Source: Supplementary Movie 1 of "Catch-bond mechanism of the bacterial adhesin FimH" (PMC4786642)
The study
The authors examine how FimH, the two-domain mannose-binding adhesin at the tip of E. coli type 1 pili, binds and releases its ligand, using crystal structures, binding kinetics, simulations and tracking of single bacteria.

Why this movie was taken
It is part of the cell-tracking experiments. E. coli (strain KB18) carrying pili with the FimH F18 variant, without the Ala188Asp change used in the companion movie, are filmed on a dish coated with mono-mannosylated bovine serum albumin, at room temperature, without flow. Phase contrast, 20x objective, surface layer about 5 µm thick, 4 to 5 frames per second over 5 min, starting about 1 min after the cells were added. No fluorescent marker. Playback is stated as six-fold accelerated. After a title card come grey raw images (1–16 s), then raw at left and binary at right (16–26 s), then processed images only (26–42 s): background subtracted and thresholded, bacteria white on black. The dividing line between raw and binary may shift. No clock or scale bar is visible in the frames supplied.

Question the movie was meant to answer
How do these bacteria behave on a mannose-coated surface in the absence of flow, and do they move or attach?

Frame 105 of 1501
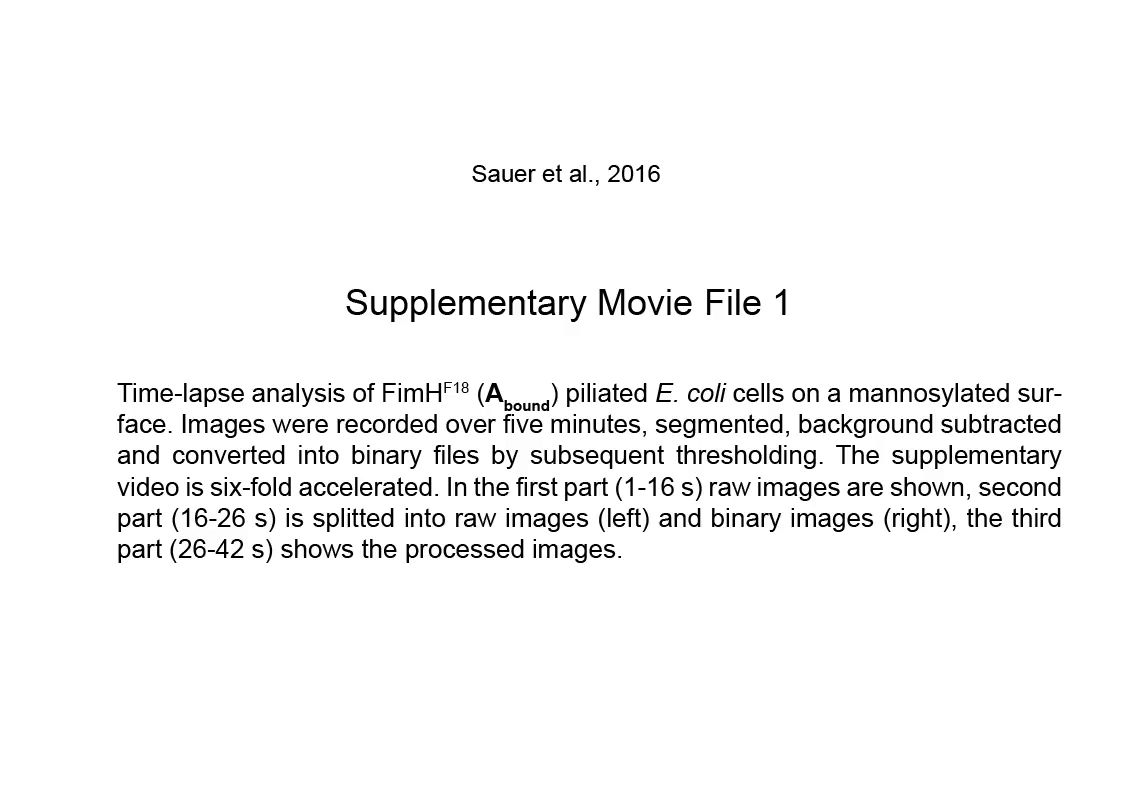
E. coli carrying type 1 pili holds a surface through FimH, the single adhesin at the tip of each long, thin pilus rod. The FimH lectin domain contains the mannose pocket, and the pilin domain anchors it to the pilus. From structural and kinetic work, when the two domains touch, the pilin domain allosterically loosens the pocket, so mannose binds and leaves quickly. Pulling force separates the domains, and the lectin domain then closes firmly on its sugar. This is the catch bond: weak at rest, long-lived under load, which would let a bacterium in the urinary tract resist urine flow yet still explore the epithelium when flow stops.

Here mannosylated albumin stands in for the host glycoproteins, and no flow supplies load. The title card's "A bound" label names the ligand-bound state with associated domains, the one expected to dominate. If its bonds are short-lived, cells should often slip free and move by swimming, if flagellated and active, or by diffusion; many simultaneous pilus contacts could still hold some in place.

No bacteria are visible yet, only the title card, so the balance between attached and moving cells at the surface is still unknown.

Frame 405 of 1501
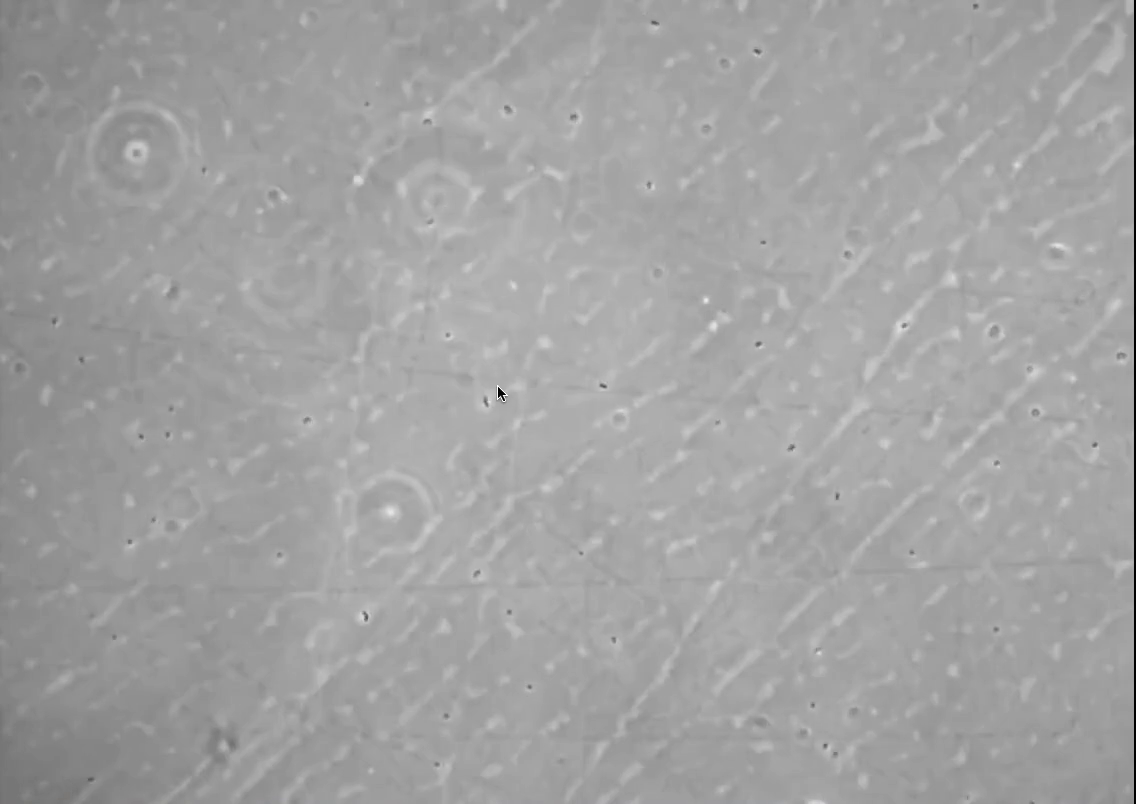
Individual E. coli cells now occupy the layer just above the mannosylated surface, close enough for their FimH tips to sample the sugar. About 70 small dark bodies, phase-dark because bacterial cytoplasm is denser than the medium, are scattered singly across the field. Some look like short rods and others like dots, probably cells tilted or seen end-on. A few lie in close pairs, which could be dividing cells or chance neighbours; there is no widespread clumping, so contact with the dish can be judged largely cell by cell.

Being in this layer does not prove attachment. It is about 5 µm deep, so a cell may be held by pili, briefly tethered, or swimming close to the surface, where hydrodynamic effects are known to keep motile E. coli. This is the first view of the cells, so it cannot separate these states. The pale streaks are probably dish or coating texture, not bacterial tracks.

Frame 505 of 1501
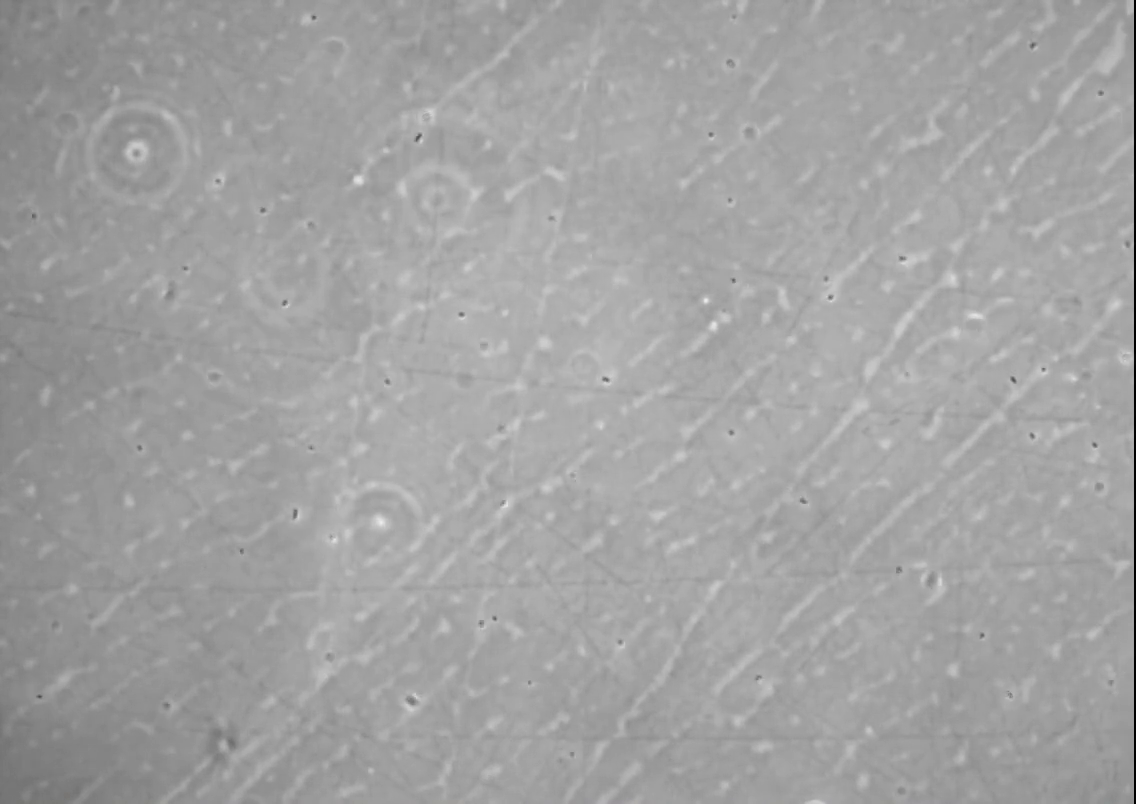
Most of these E. coli are not held by the mannosylated surface; they are swimming through the layer above it. They advance about two body lengths between images half a second apart, along smooth, often curved paths that run in every direction. Brownian motion should shift a cell only about a body length in a few seconds, so diffusion alone cannot explain this, and the lack of a shared direction argues against bulk drift. Out-of-focus ring-like cells come and go, suggesting movement up and down too.

A minority stays. Over a dozen bodies keep to their own neighbourhoods. Most of these, including a rod near the middle that turns and flickers, wander by a body length or more, as non-swimming or loosely tethered cells would. One near the right edge is different: it keeps its site to within a fraction of a body length for this whole interval, about 17 s, while its neighbours exchange, so it is probably anchored by pili.

This fits weak, rapidly released FimH bonds without load, with occasional firmer attachment, but the bonds themselves are not visible. Several earlier close pairs have gone, favouring chance neighbours over dividing cells.

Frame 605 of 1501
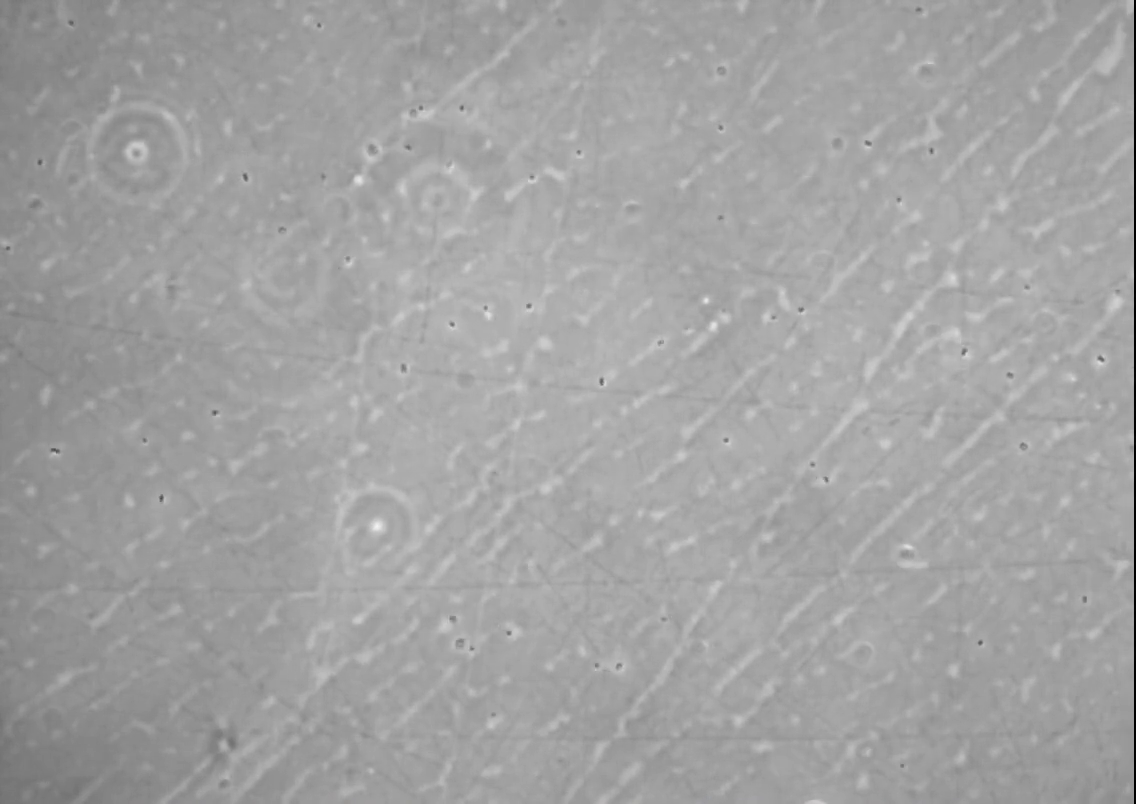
The mannosylated surface catches and loses single E. coli while the population keeps exploring it. The cell anchored near the right edge leaves at the start of this interval, shifting by a body length and then several more in the next half second, as a swimmer breaking free would. Soon after, a cell between the two upper ring patterns moves in, slows over two or three seconds and then stays to within a fraction of a body length for the remaining 13 s or so. That is what capture by FimH on several pili should look like, although nonspecific sticking is possible.

Capture and loss roughly offset each other: most E. coli still leave their sites within seconds, and the number near the dish does not rise. If attachment were effectively irreversible, stationary cells should accumulate.

Other lingering cells are held less well, if at all. The central rod stays near its site, turning and flickering between dark and bright, consistent with a loose tether that lets its body rock. A larger, defocused cell to its lower right wanders only a few body lengths, and a close group in the lower half shifts slowly while its members go in and out of focus. These look more like non-swimming cells diffusing than bound ones.

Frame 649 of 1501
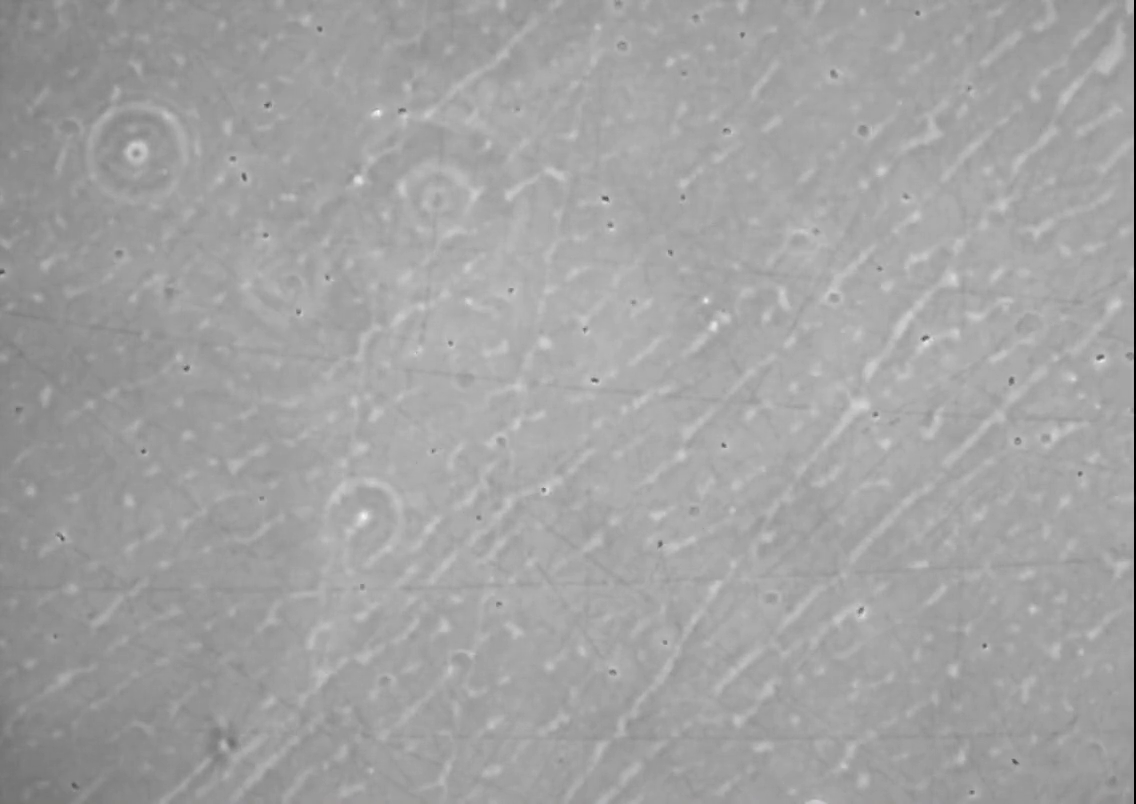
A minority of E. coli is now staying at or settling onto the mannosylated surface while the rest keep exchanging, so the population holds both exploring and locally held cells. Over about 7 s, the ringed cell to the lower right of the centre shifts several body lengths with shortening steps and sharpens into a small dark rod. Another, right of the centre, sharpens almost in place. Both are probably descending into the plane near the dish, where FimH could engage mannose, though arrival is not yet proof of binding.

The central cell jitters by about a body length, more than a rigid anchor would allow; a flexible pilus tether or release and rebinding would fit. A neighbour below and to its right moves still less, and several others keep their sites within a body length. Slow diffusion could explain some of these. The newly captured cell between the upper ring patterns is the steadiest: it barely shifts at all, so it is more likely held by several weak FimH contacts or nonspecific sticking.

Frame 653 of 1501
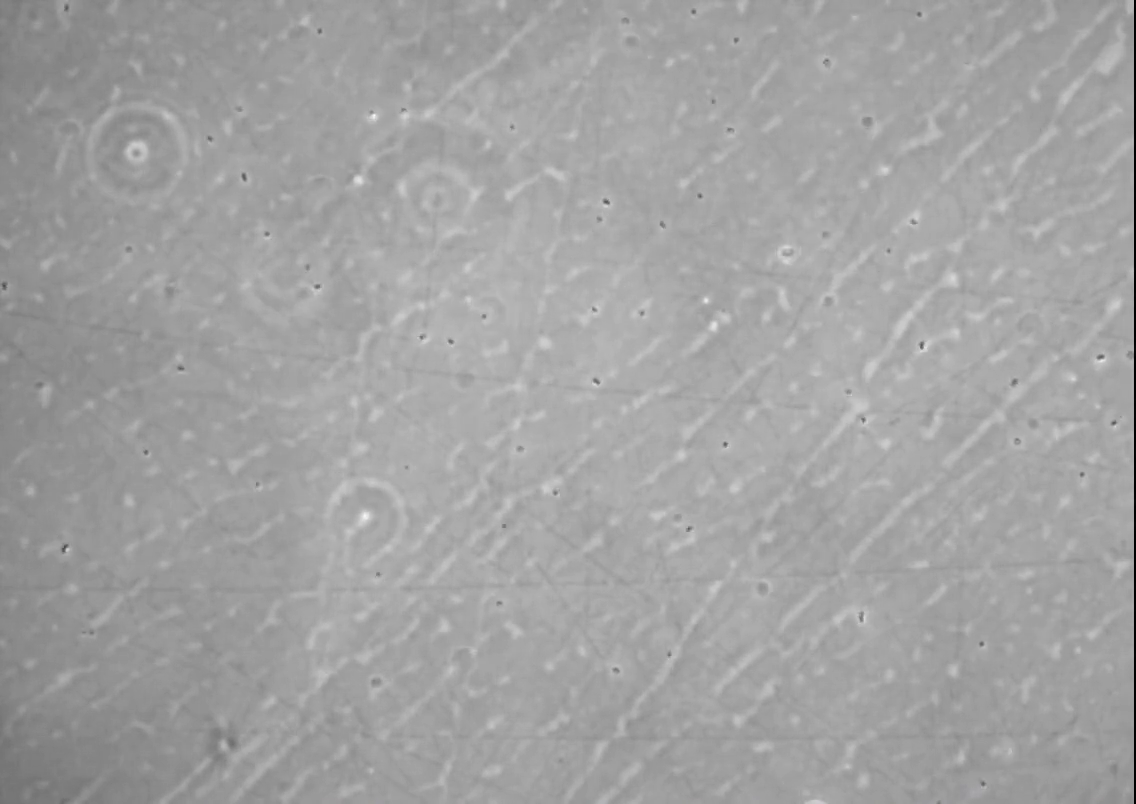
The E. coli population splits on a sub-second scale into cells that swim past the mannose and cells that barely move. The central cell and its lower-right neighbour keep their sites, as do many others across the field. Between them, three cells just above the centre appear to shift about two to four body lengths in a single step between recorded images, in different directions, if matched to their nearest successors. Brownian motion over that time should give well under a body length, so flagellar swimming is the likely cause. Further right, a pale, defocused cell gains a bright rim and dark core, probably through a change in height or tilt.

Stillness over so short a time does not show binding, since a free, non-swimming cell would also barely move. The central cell's persistence through earlier views is stronger evidence for a tether. The swimmers fit weak FimH bonds that capture poorly without load, but they may simply not have touched mannose.

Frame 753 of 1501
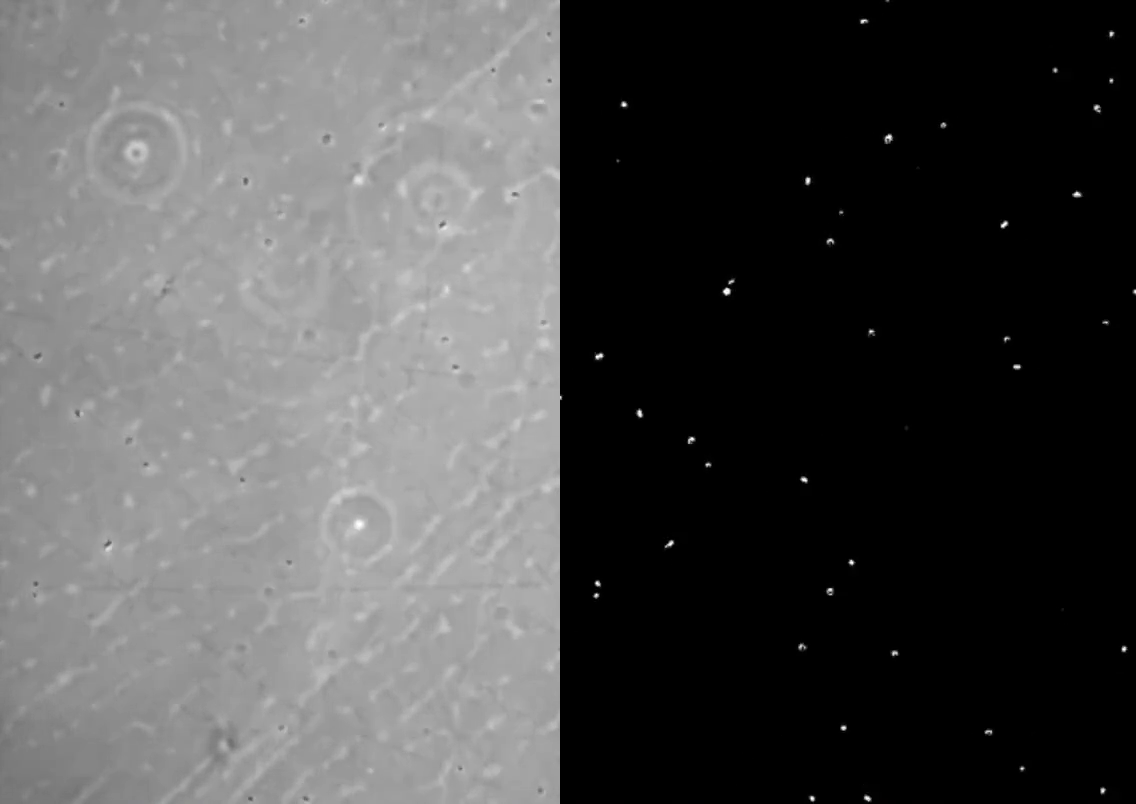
The mannosylated surface holds a few E. coli at different degrees of tightness while most cells keep exchanging above it. Thresholding now isolates the cells in the left half of the field, so the smaller cell count reflects the crop, not detachment, and the central cell is out of view. Over about 17 s, the captured cell between the two upper ring patterns stays within a fraction of a body length. A free, non-swimming cell should diffuse a body length or two in that time, as its slower neighbours do, so this cell is probably held by pili. It also turns repeatedly about its site, as if they gripped it at one place and let the body pivot. Two others, one just below it and one further down to the left, wander about a body length around their sites, as looser tethers or slow diffusion would allow.

A double spot to the left also persists and changes outline; it matches an irregular dark body in the raw view, present since the first images, so it is a real object, either a small clump of cells or debris. Elsewhere, most positions change within about 3 s, with no visible build-up of held cells. That fits weak unloaded FimH bonds, with several needed to hold a cell, although nonspecific sticking remains possible.

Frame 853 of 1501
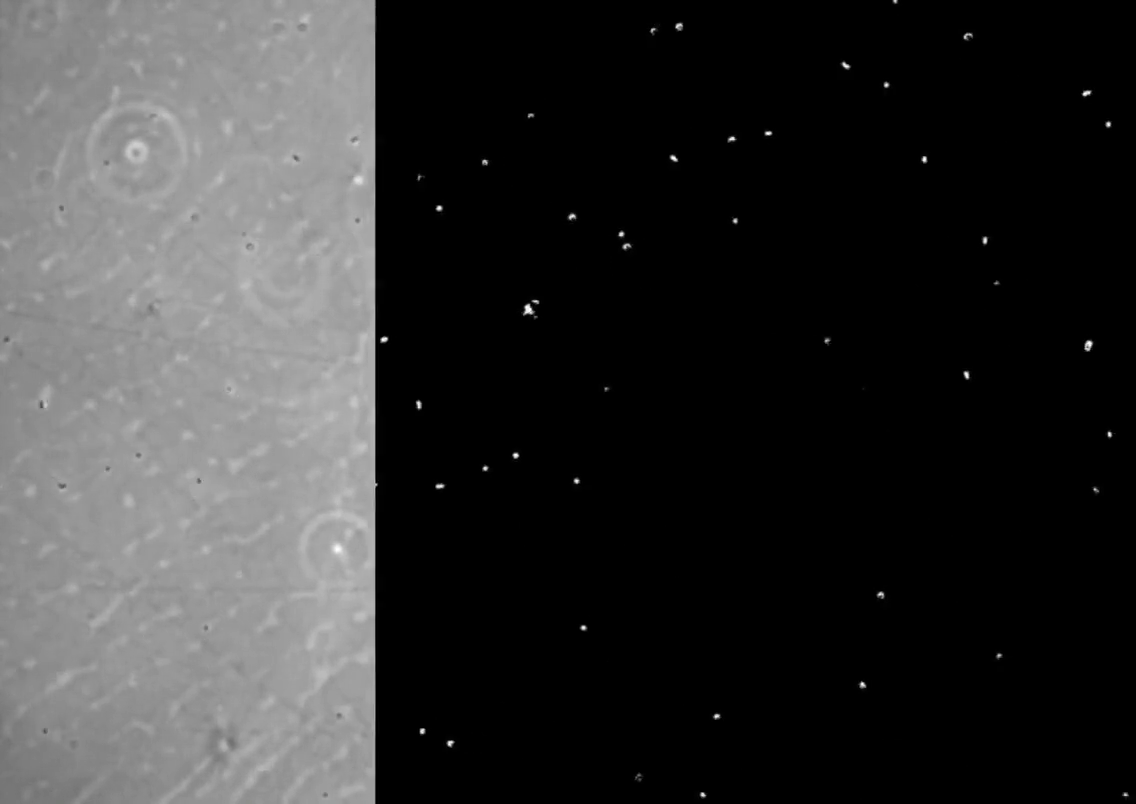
The mannosylated surface keeps exchanging its E. coli without gathering them, and even a steadily held cell does not stay for good. The cell between the upper ring patterns keeps its site, still pivoting, for about another 9 s and then swims away: within half a second it is about four body lengths off, and it goes on in the same direction, still in focus. So this is release, not sinking out of the focal layer, and the cell remained motile while held, for roughly 50 s in all. FimH tethers that let go under little load would explain it, and the pull of its own flagella did not keep it bound. A defocused cell passes beside it just beforehand, perhaps by chance.

The cell just below it creeps about two body lengths in small, one-sided steps. The bright ringed particle and the double spot creep in a broadly similar direction, but slow bodies elsewhere go other ways, so diffusion or a weak local current fits better than drift across the dish. The double spot now looks more like loose debris than held cells.

Most other cells still relocate within about 3 s, too far for diffusion, as swimmers would. The central cell, back in view as the thresholded panel widens, is still near its old site. Cell number per area stays about the same, so I see no build-up.

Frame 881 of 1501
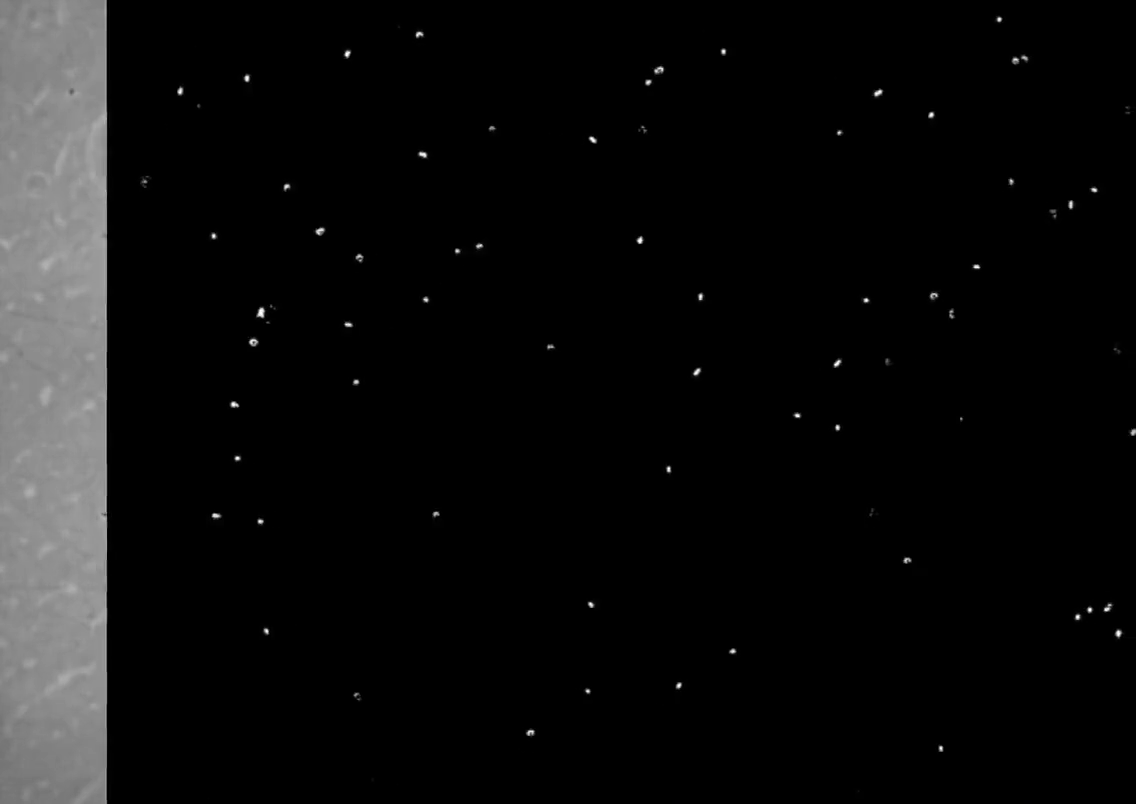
The E. coli keep moving independently over the mannose, each at its own pace, and nothing here suggests fluid is carrying them. The processed panel slides as it widens, so I judged positions against the double spot. That spot barely moves over about 6 s, and other slow bodies shift by a body length or so in differing directions.

Near the double spot, cells travel many body lengths toward the field's interior while others cross the opposite way. Their paths bend and their steps vary: one that crosses at about two body lengths per half second shortens its steps for a second or so, turns, and lengthens them again. A further cell crosses toward the double spot at several body lengths per second. This is probably swimming. The brief slowing could reflect a FimH contact, a turn or drag near the dish, but none is visible, and the swimmers as a group do not slow.

Among these movers, one cell stays within about a body length, so it is probably loosely tethered, though slow diffusion remains possible. The central cell, too, still keeps near its site.

Cell number rises in proportion to the area revealed, so attached cells are still not accumulating.

